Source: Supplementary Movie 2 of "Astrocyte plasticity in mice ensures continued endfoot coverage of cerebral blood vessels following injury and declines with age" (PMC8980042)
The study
The authors use a two-photon laser to kill single astrocytes in the cortex of living, anaesthetised mice, through a cranial window, and test what follows for the astrocytes' contact with blood vessels and for vessel function.

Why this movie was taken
It shows an "original" astrocyte, one already in contact with a precapillary arteriole, for comparison with other astrocytes. The mouse is Aldh1l1-cre x GCaMP5G: astrocytes express the calcium sensor GCaMP5G (grey/white, brighter when calcium is higher); blood vessels are red. It is a single optical plane; the methods give one image every 3 s, with recording before and after stimulation. A white dot marks when and where the laser stimulates the astrocyte (800 ms, within the soma). White bars mark where the vessel response is assessed. Graphs drawn during the movie: change in vessel diameter (%), left; calcium ΔF/F (%), right; time in seconds. No scale bar is visible in the frames supplied.

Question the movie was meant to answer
When this astrocyte is laser-stimulated, do its calcium signal and the vessel's diameter change, and if so how and when?

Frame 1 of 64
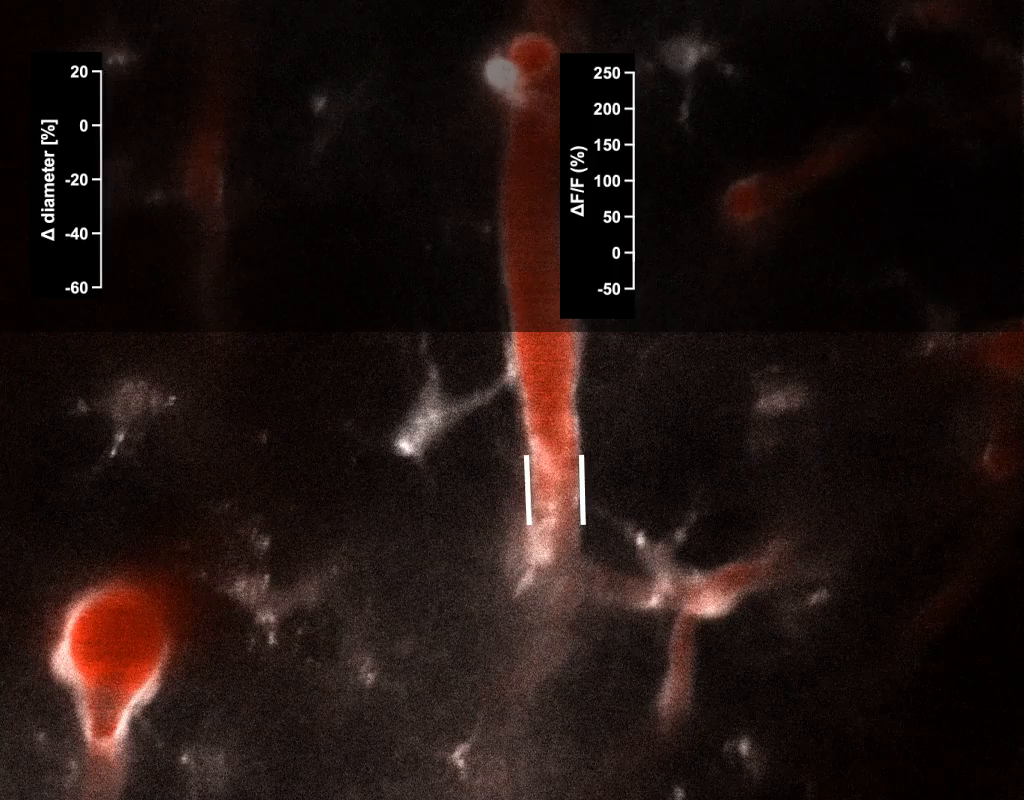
This is the neurovascular unit of the cortex at rest: a precapillary arteriole, wrapped by astrocyte endfeet, that feeds smaller branches. Contractile mural cells, unlabelled here, set the arteriole's diameter and so the flow downstream. Astrocytes sit between synapses and vessel. In other work, a calcium rise in the soma, often from internal stores, can spread to the endfeet and release vasoactive signals: prostaglandins, epoxyeicosatrienoic acids or potassium can relax mural cells, whereas 20-HETE, or high potassium, can constrict them. Which way the vessel goes depends on conditions, and how far astrocytes drive it is debated.

GCaMP5G outlines the vessel walls as a thin sheath, as expected of endfeet. One astrocyte to the left of the arteriole extends a process that ends on its wall, just upstream of the measured segment; another lies beside the side branch on the right. The stimulation dot has not appeared, so the target is not yet identified, though the left-hand cell is the likelier one. The experiment will ask whether raising calcium in one such soma moves the vessel.

For now the arteriole is open and nearly fills the space between the bars, and neither graph has a trace. Brightness differences between astrocytes cannot be read as activity, because GCaMP5G level and focus also affect them.

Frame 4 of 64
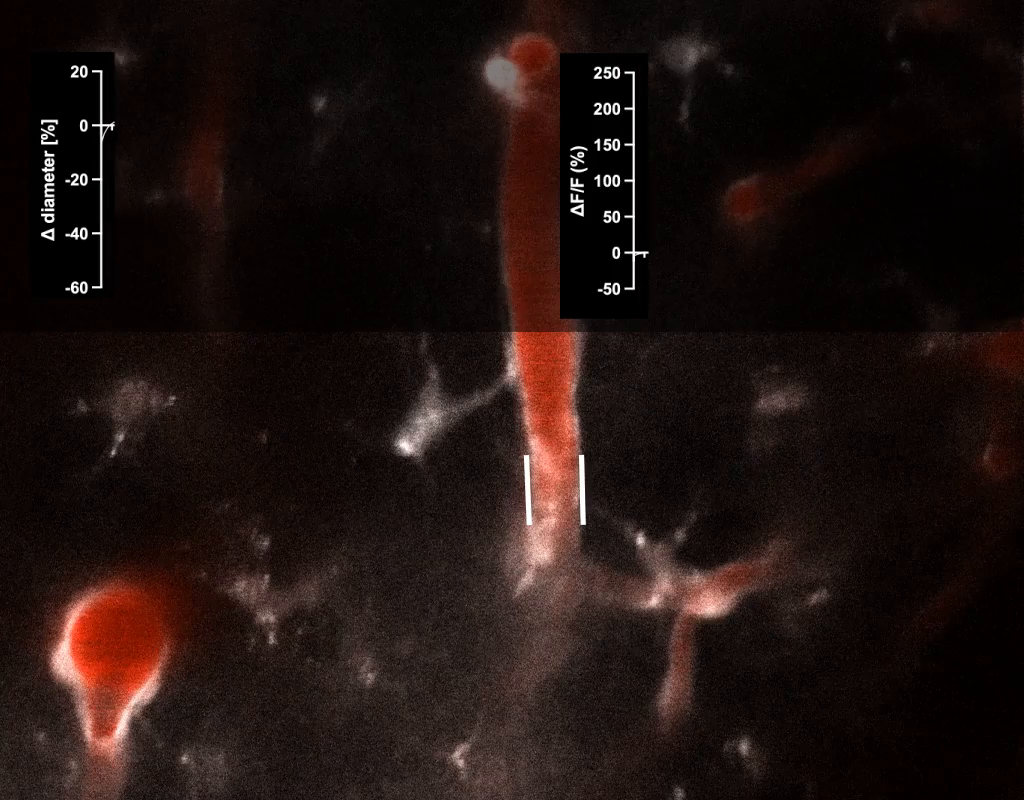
The neurovascular unit gives no sign of change: the graphs describe an arteriole near its resting tone and an astrocyte without a calcium event. The calcium trace has begun and lies flat near 0%. The tissue picture has not refreshed since the first frame, so the unchanged look of the left-hand astrocyte, its process and the endfeet is not yet independent evidence that they are quiet. Spontaneous somatic transients are often suppressed by anaesthesia in other studies, so a quiet soma is not surprising, although slow sampling in one plane could miss brief or local signals in fine processes.

The diameter trace starts roughly 5% below zero and settles at about zero. This is probably measurement noise or slight spontaneous fluctuation in mural-cell tone, and too few points exist to call it vasomotion. No stimulation dot has appeared, so this stretch provides the baseline: a later response would need to clearly exceed these few percent.

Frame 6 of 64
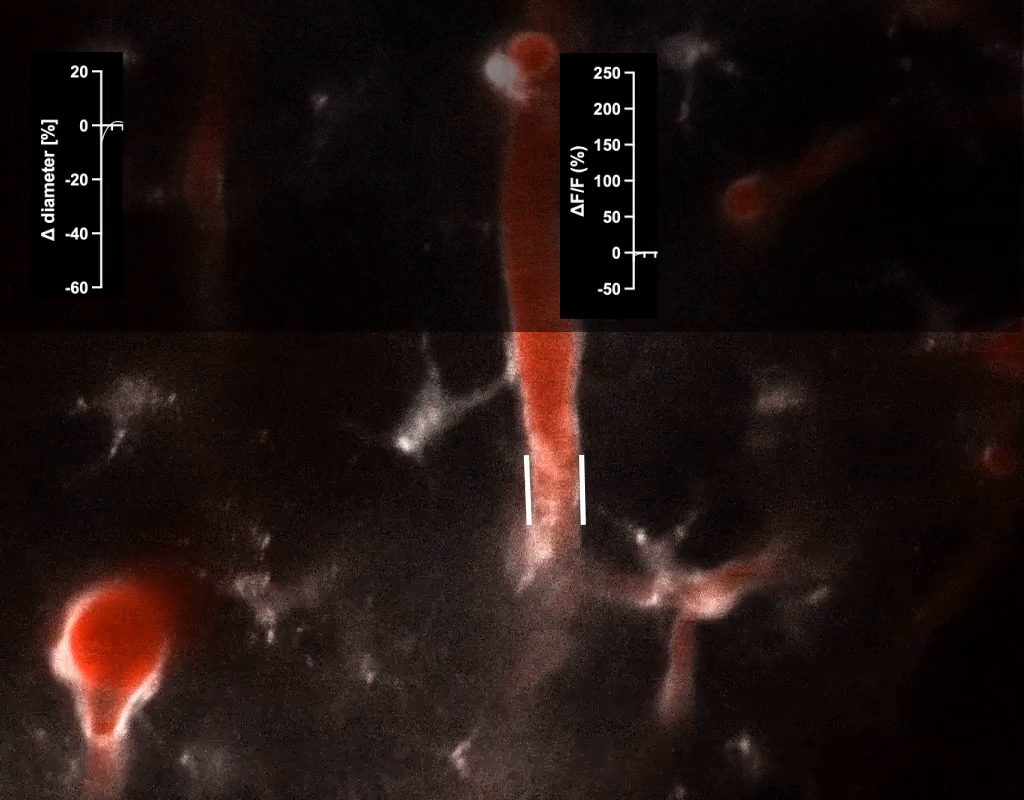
The neurovascular unit has barely changed: the arteriole holds its tone and the astrocytes remain without a calcium event. The diameter trace levels off at zero or about 1% above it and the calcium trace stays flat near 0%. In the first refreshed tissue picture the arteriole between the bars keeps its width to within about 1%. The left-hand astrocyte's soma is about 6% dimmer while the neuropil keeps its brightness; so small a difference could be focus or noise as easily as a slight fall in GCaMP5G signal.

The levelling of the diameter trace suggests that its early dip was a brief fluctuation or measurement noise rather than the start of a sustained dilation. Steady diameter alongside quiet astrocyte calcium is what an unstimulated vessel should show, but it cannot tell whether resting astrocyte calcium helps to maintain that tone. No stimulation dot has appeared, so this still belongs to the baseline.

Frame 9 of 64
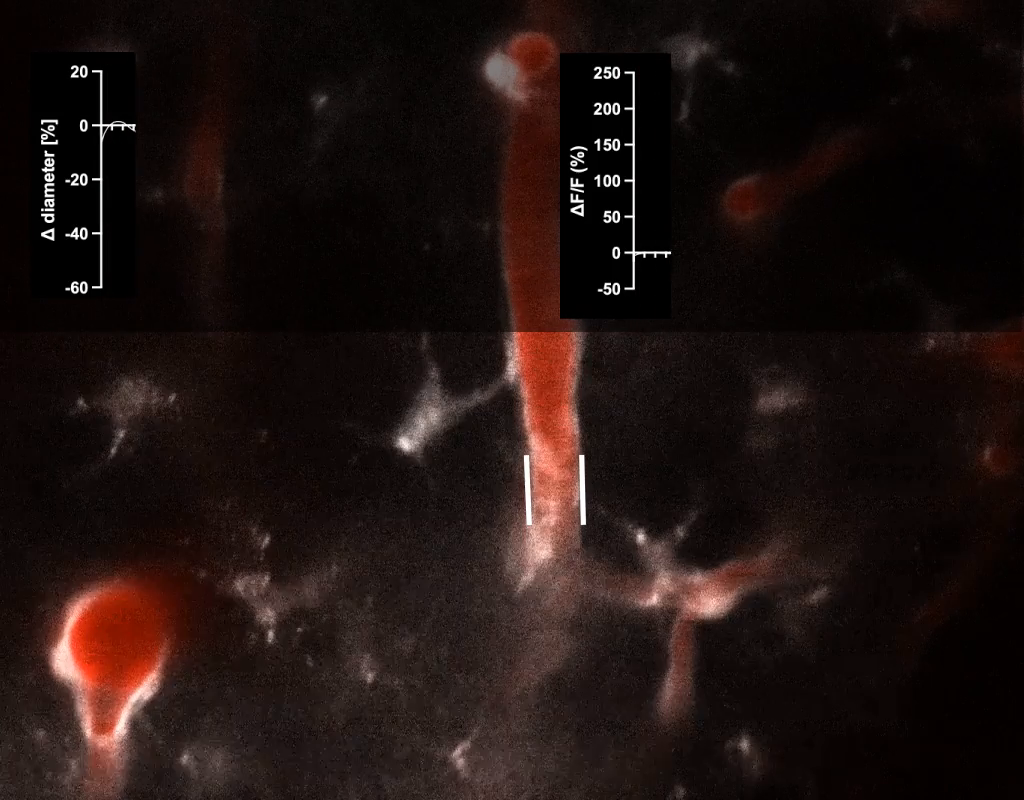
The neurovascular unit is still at rest according to its graphs, with no calcium event in the astrocyte and only a small drift in the arteriole's diameter. The diameter trace passes its shallow peak of about 1% and slips back through zero to roughly 1–2% below it, while the calcium trace stays flat near 0%. The tissue picture has not refreshed in this interval, so it cannot confirm either signal.

This small rise and fall weakens the earlier reading that the vessel had simply levelled off: diameter drifts by a percent or two either way, which could be slight mural-cell tone changes, small movements of the brain, or measurement error. Because the trace drifts without a detectable somatic calcium change, a transient in the recorded astrocyte is unlikely to be its cause. No stimulation dot has appeared, so a similarly small shift later should not be credited to the laser.

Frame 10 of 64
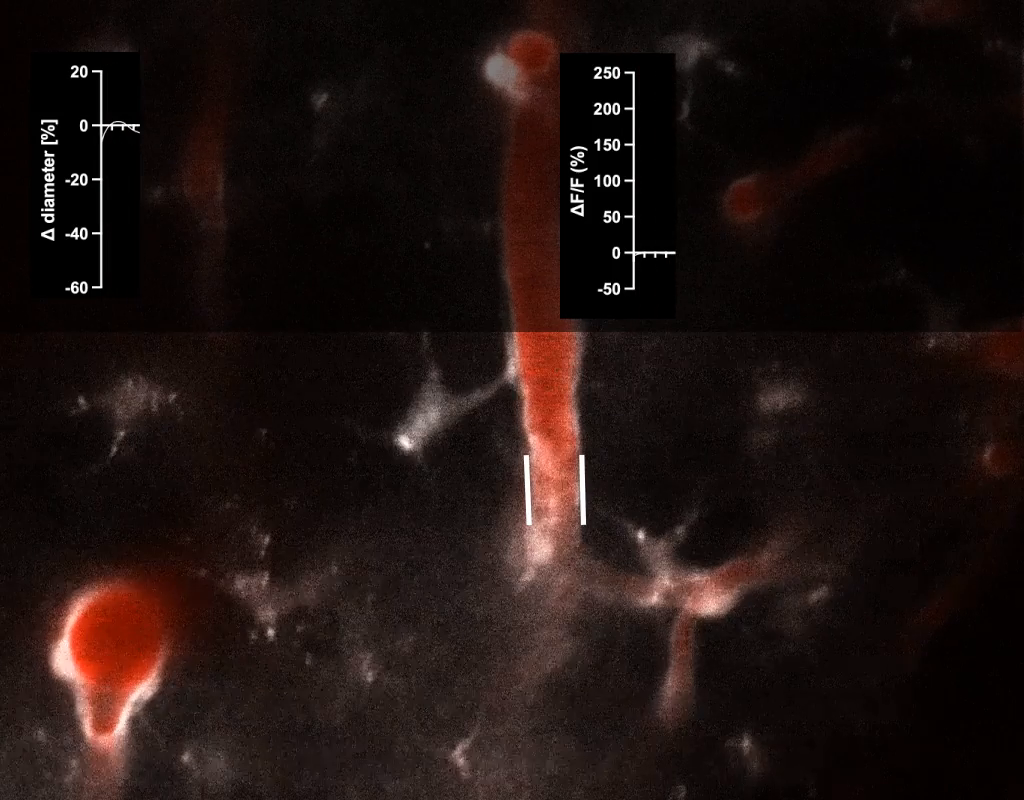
The neurovascular unit remains at rest, and the arteriole shows only the continuation of its small downward drift. The diameter trace now sits roughly 2–3% below zero, still less than the dip of about 5% at the start of the recording, and the wall between the bars does not visibly move inward. Slight mural-cell tightening could produce this. So could a small shift of the brain through the single focal plane, because the neighbouring large vessel and side branch also change slightly in outline.

The calcium trace stays near 0%, and the left-hand astrocyte, its process and its contact with the arteriole show no GCaMP5G rise. The drift therefore has no detectable somatic calcium signal before or alongside it, although a brief endfoot signal could be missed at this sampling rate. With no stimulation dot yet, it belongs to the baseline, and any later constriction should be judged against a vessel already drifting slightly downward.

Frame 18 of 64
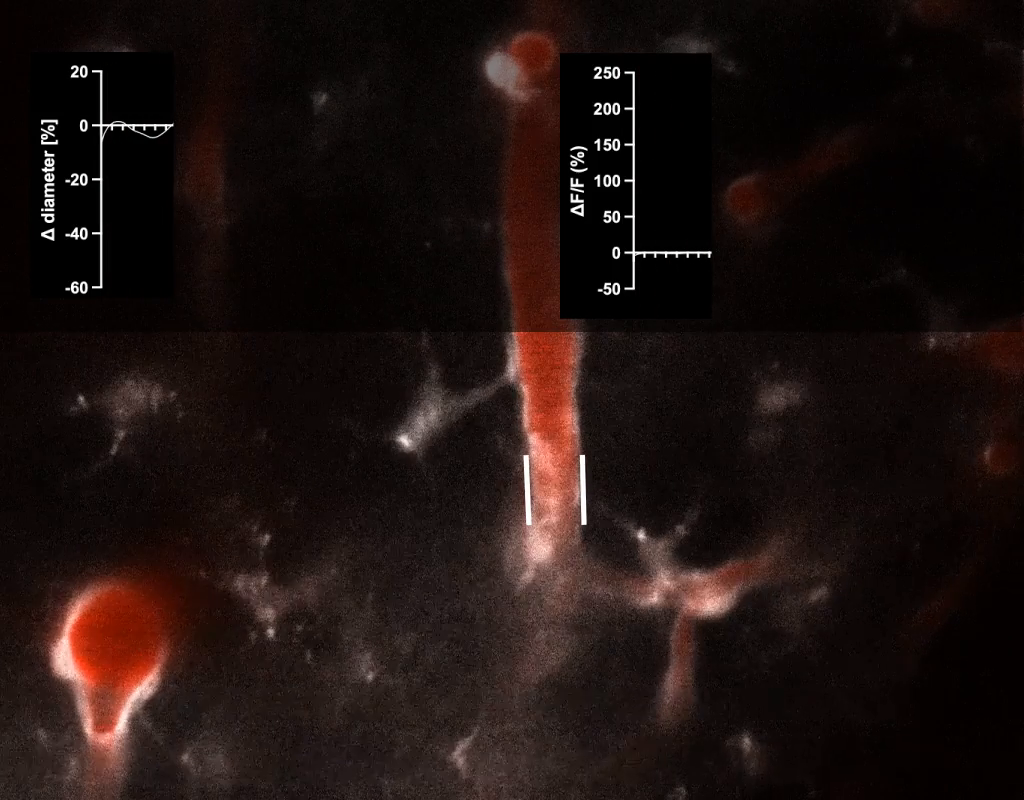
The diameter trace recovers on its own from its small narrowing while the calcium trace stays at rest. It bottoms out roughly 4–5% below zero and then climbs back to about zero, slightly faster than it fell, and ΔF/F remains flat near 0%. The last note's advice to judge a later constriction against a falling vessel no longer holds, because the drift has reversed.

The left-hand astrocyte's soma does not keep its brightness: it is now about a quarter dimmer than at the start and its process dims less, while the astrocyte by the side branch is unchanged. The whole field is also creeping slowly, so the cell is probably slipping out of the focal plane, although a slow fall in its calcium or bleaching cannot be excluded; the flat ΔF/F trace does not show this loss.

A slow fall and return of diameter would fit weak vasomotion, in which mural cells rhythmically change their own calcium and tension. The imaged arteriole, however, stays within about 1% of its earlier width, so edge-detection error or tissue movement is as likely. No stimulation dot has appeared, so about 5% either way is the spontaneous range a laser response must exceed.

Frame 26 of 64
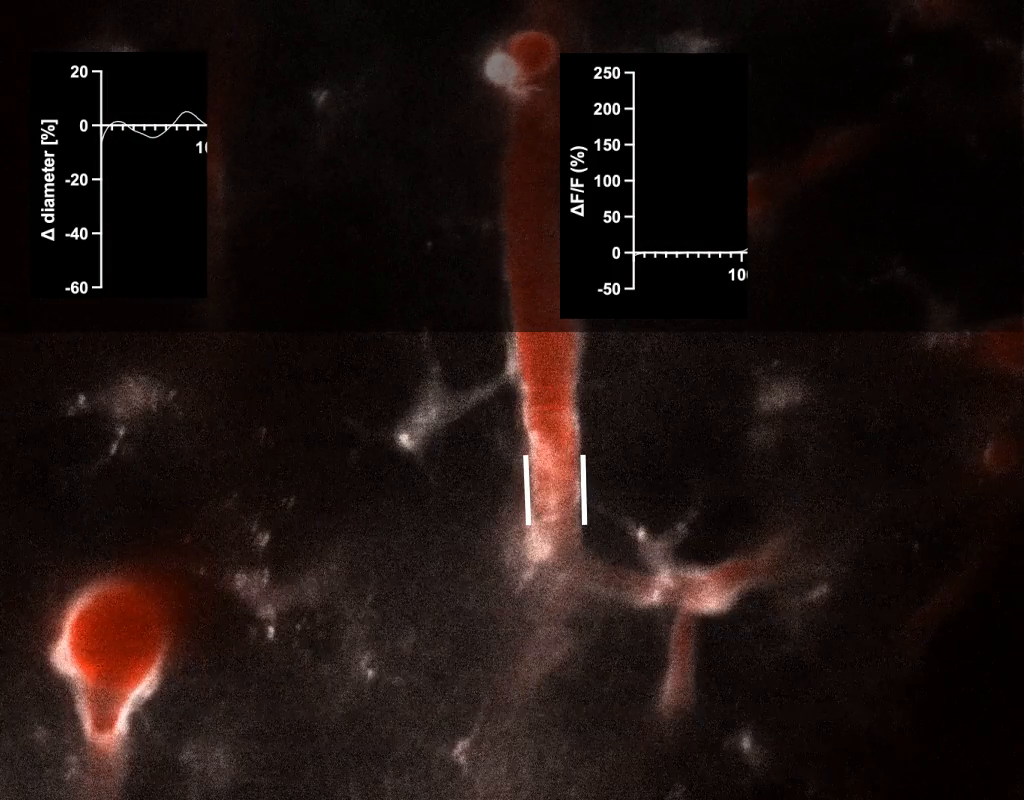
According to its trace, the arteriole swings past its resting calibre and comes back while the astrocyte shows no calcium event. Diameter rises to about 5% above zero near 80 s, then falls to about zero by 100 s, yet the imaged wall between the bars moves by no more than about 1%. This roughly mirrors the earlier dip, so the spontaneous range of the trace is still about 5% either way. The two peaks lie roughly 65 s apart, slower than the vasomotion near 0.1 Hz usually reported in cortical arterioles. That weakens my vasomotion reading; slow drift in mural-cell tone, tissue movement or smoothing of the trace fits as well.

The calcium trace stays flat until its last points, just past 100 s, where it lifts a few percent. The left-hand astrocyte's soma does the opposite: it has faded to roughly a third below its starting brightness, and its process has dimmed too, probably because tissue creep is carrying the cell out of focus. No stimulation dot has appeared, so the lift is not yet an event. The arteriole's decline began about 20 s before that lift, so the lift cannot have started it.

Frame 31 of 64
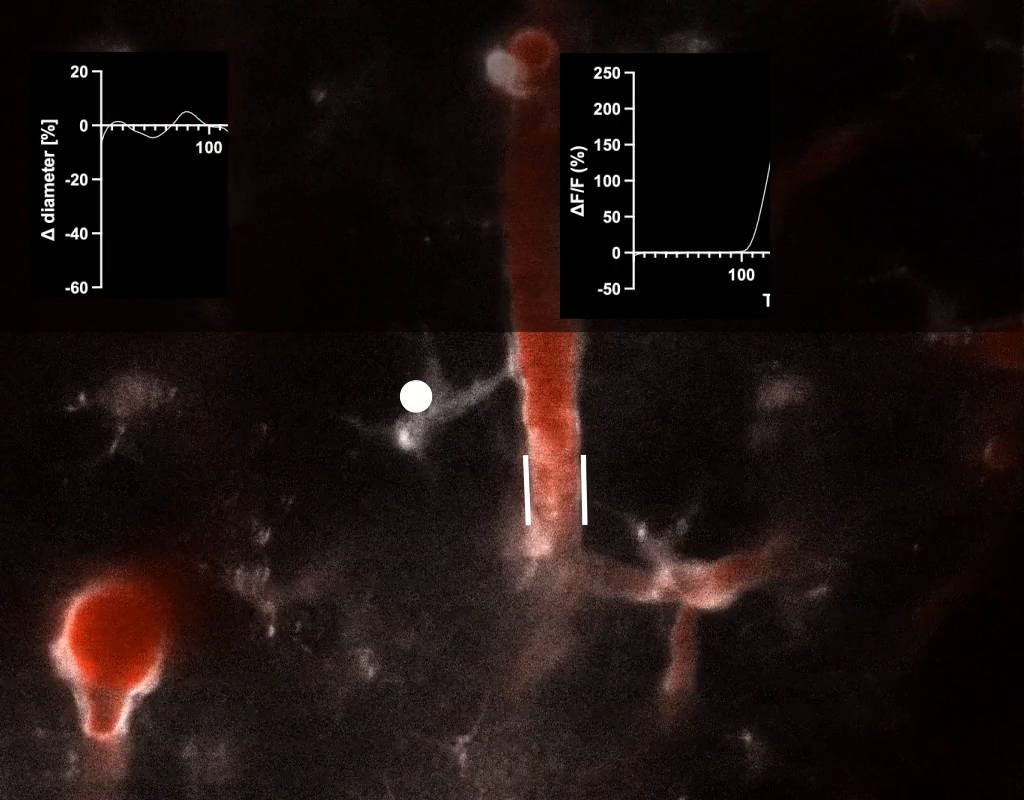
The laser now hits the left-hand astrocyte, confirming it as the target, and the cell mounts a large calcium response. In the tissue picture that refreshes while the dot is up, its soma brightens by nearly half over the picture before, its process to the arteriole roughly doubles, and a finer process on the far side brightens too; ΔF/F climbs steeply to about 115%. The light probably starts this by releasing stored calcium or perturbing the membrane. The stretch of process nearest the wall brightens by about half, so calcium has probably reached the perivascular contact, although a single new picture cannot show the direction of spread. The soma had been fading beforehand and has not yet regained its brightness at the start of the recording. The astrocyte by the side branch shows no comparable rise.

The last note was too cautious: the small lift was the foot of this rise. It precedes the dot, as does a climb to about 30%, but no fresh tissue picture falls in that climb and the calcium graph is drawn several seconds ahead of the diameter graph here. Smoothing or imperfect alignment is likelier than spontaneous activity.

The arteriole's trace has only slipped to about 2–3% below zero, within its baseline range, and the imaged vessel is not narrower, so no vascular response can yet be claimed.

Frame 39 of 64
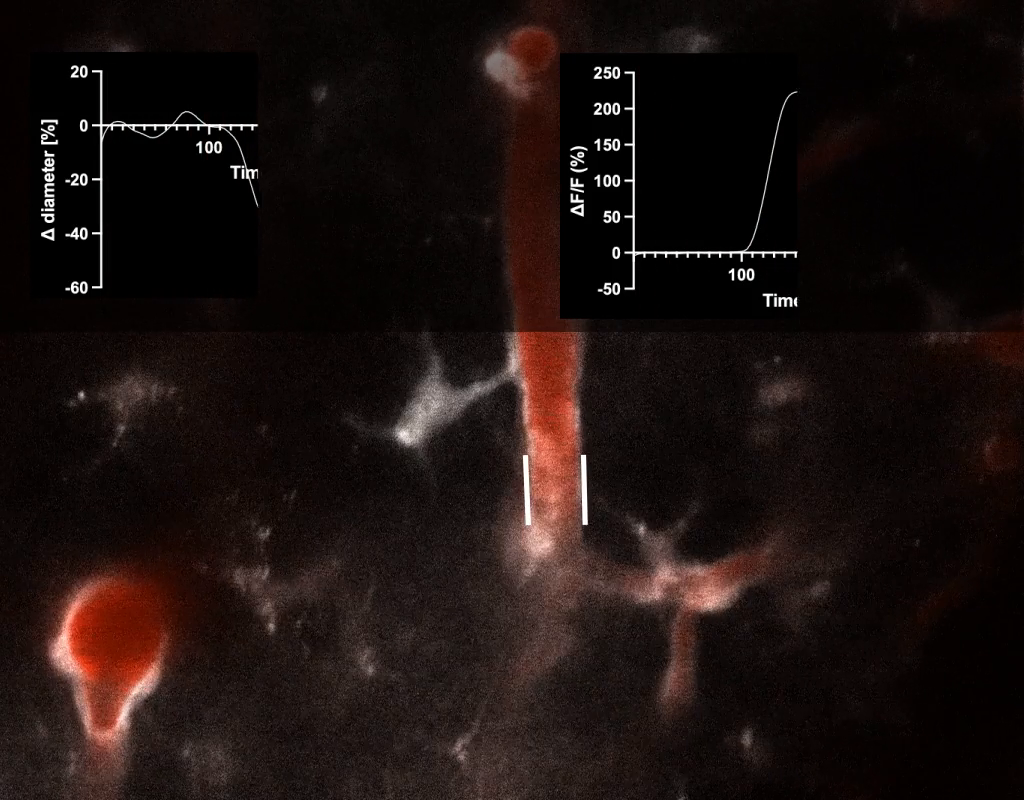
The arteriole now begins to constrict, according to its diameter trace, while the stimulated astrocyte's calcium approaches a plateau. ΔF/F slows near 220%, and after the dot has gone GCaMP5G reaches about twice its pre-laser level in the soma and two to three times that level along the process to the arteriole. The response thus outlasts the 800 ms pulse, probably through continued store release and calcium entry, though laser injury could also sustain it.

Diameter passes the 5% baseline range near 125 s and falls to about −30%, roughly 20 s after calcium began rising on its own time axis. That order fits an astrocyte signal contracting mural cells, perhaps high potassium, or arachidonic acid that smooth muscle converts to 20-HETE, as proposed from brain slices (PMC3410924). One cell cannot exclude a direct effect of the laser. The slip I called baseline decline may have been the foot of this constriction.

The imaged vessel does not yet share it: between the bars and just upstream it is, if anything, about 5% wider than at baseline, which may be a slight dilation or drift through the focal plane. The trace therefore probably runs ahead of the images, and the constriction needs confirmation in the vessel itself.

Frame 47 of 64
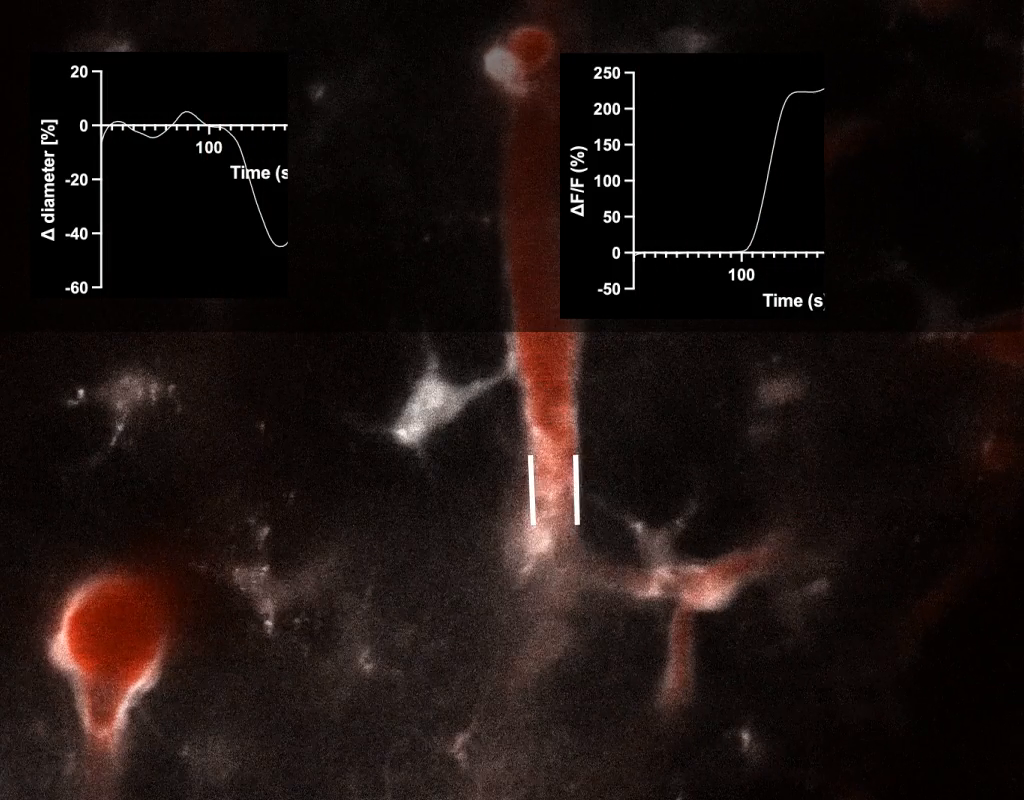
The arteriole is now visibly constricting, which confirms what the last note had only from the trace. Its lumen first holds at or just above baseline, then in the latest refreshed picture both walls have moved inward and the marked segment is about 14% narrower; the marker bars glide inward between pictures and are not themselves the wall. The narrowing is clearest in this downstream stretch and only about 3% near the stimulated astrocyte's contact, so it is unlikely to be a simple sideways shift of the tissue. Mural cells there are probably shortening; local differences in their contractility, or a signal spreading along the wall, could explain the site.

The trace bottoms near −45% at about 165 s and turns up by a percent or two, too little to call relaxation. It still runs ahead of the images.

Somatic calcium holds at about 220–225% and the soma brightens further, but the process dims toward the wall, losing more than a third of its signal there. Calcium may be falling near the contact before it falls in the soma, although the tissue also shifts slightly and several unstimulated astrocytes change a little in brightness at the same moment, so focus may contribute. Sustained somatic calcium is compatible with continued release of a constrictor or with laser injury; the constrictor's identity remains untested. The astrocyte by the side branch shows no comparable rise, arguing against a large calcium wave through the network.

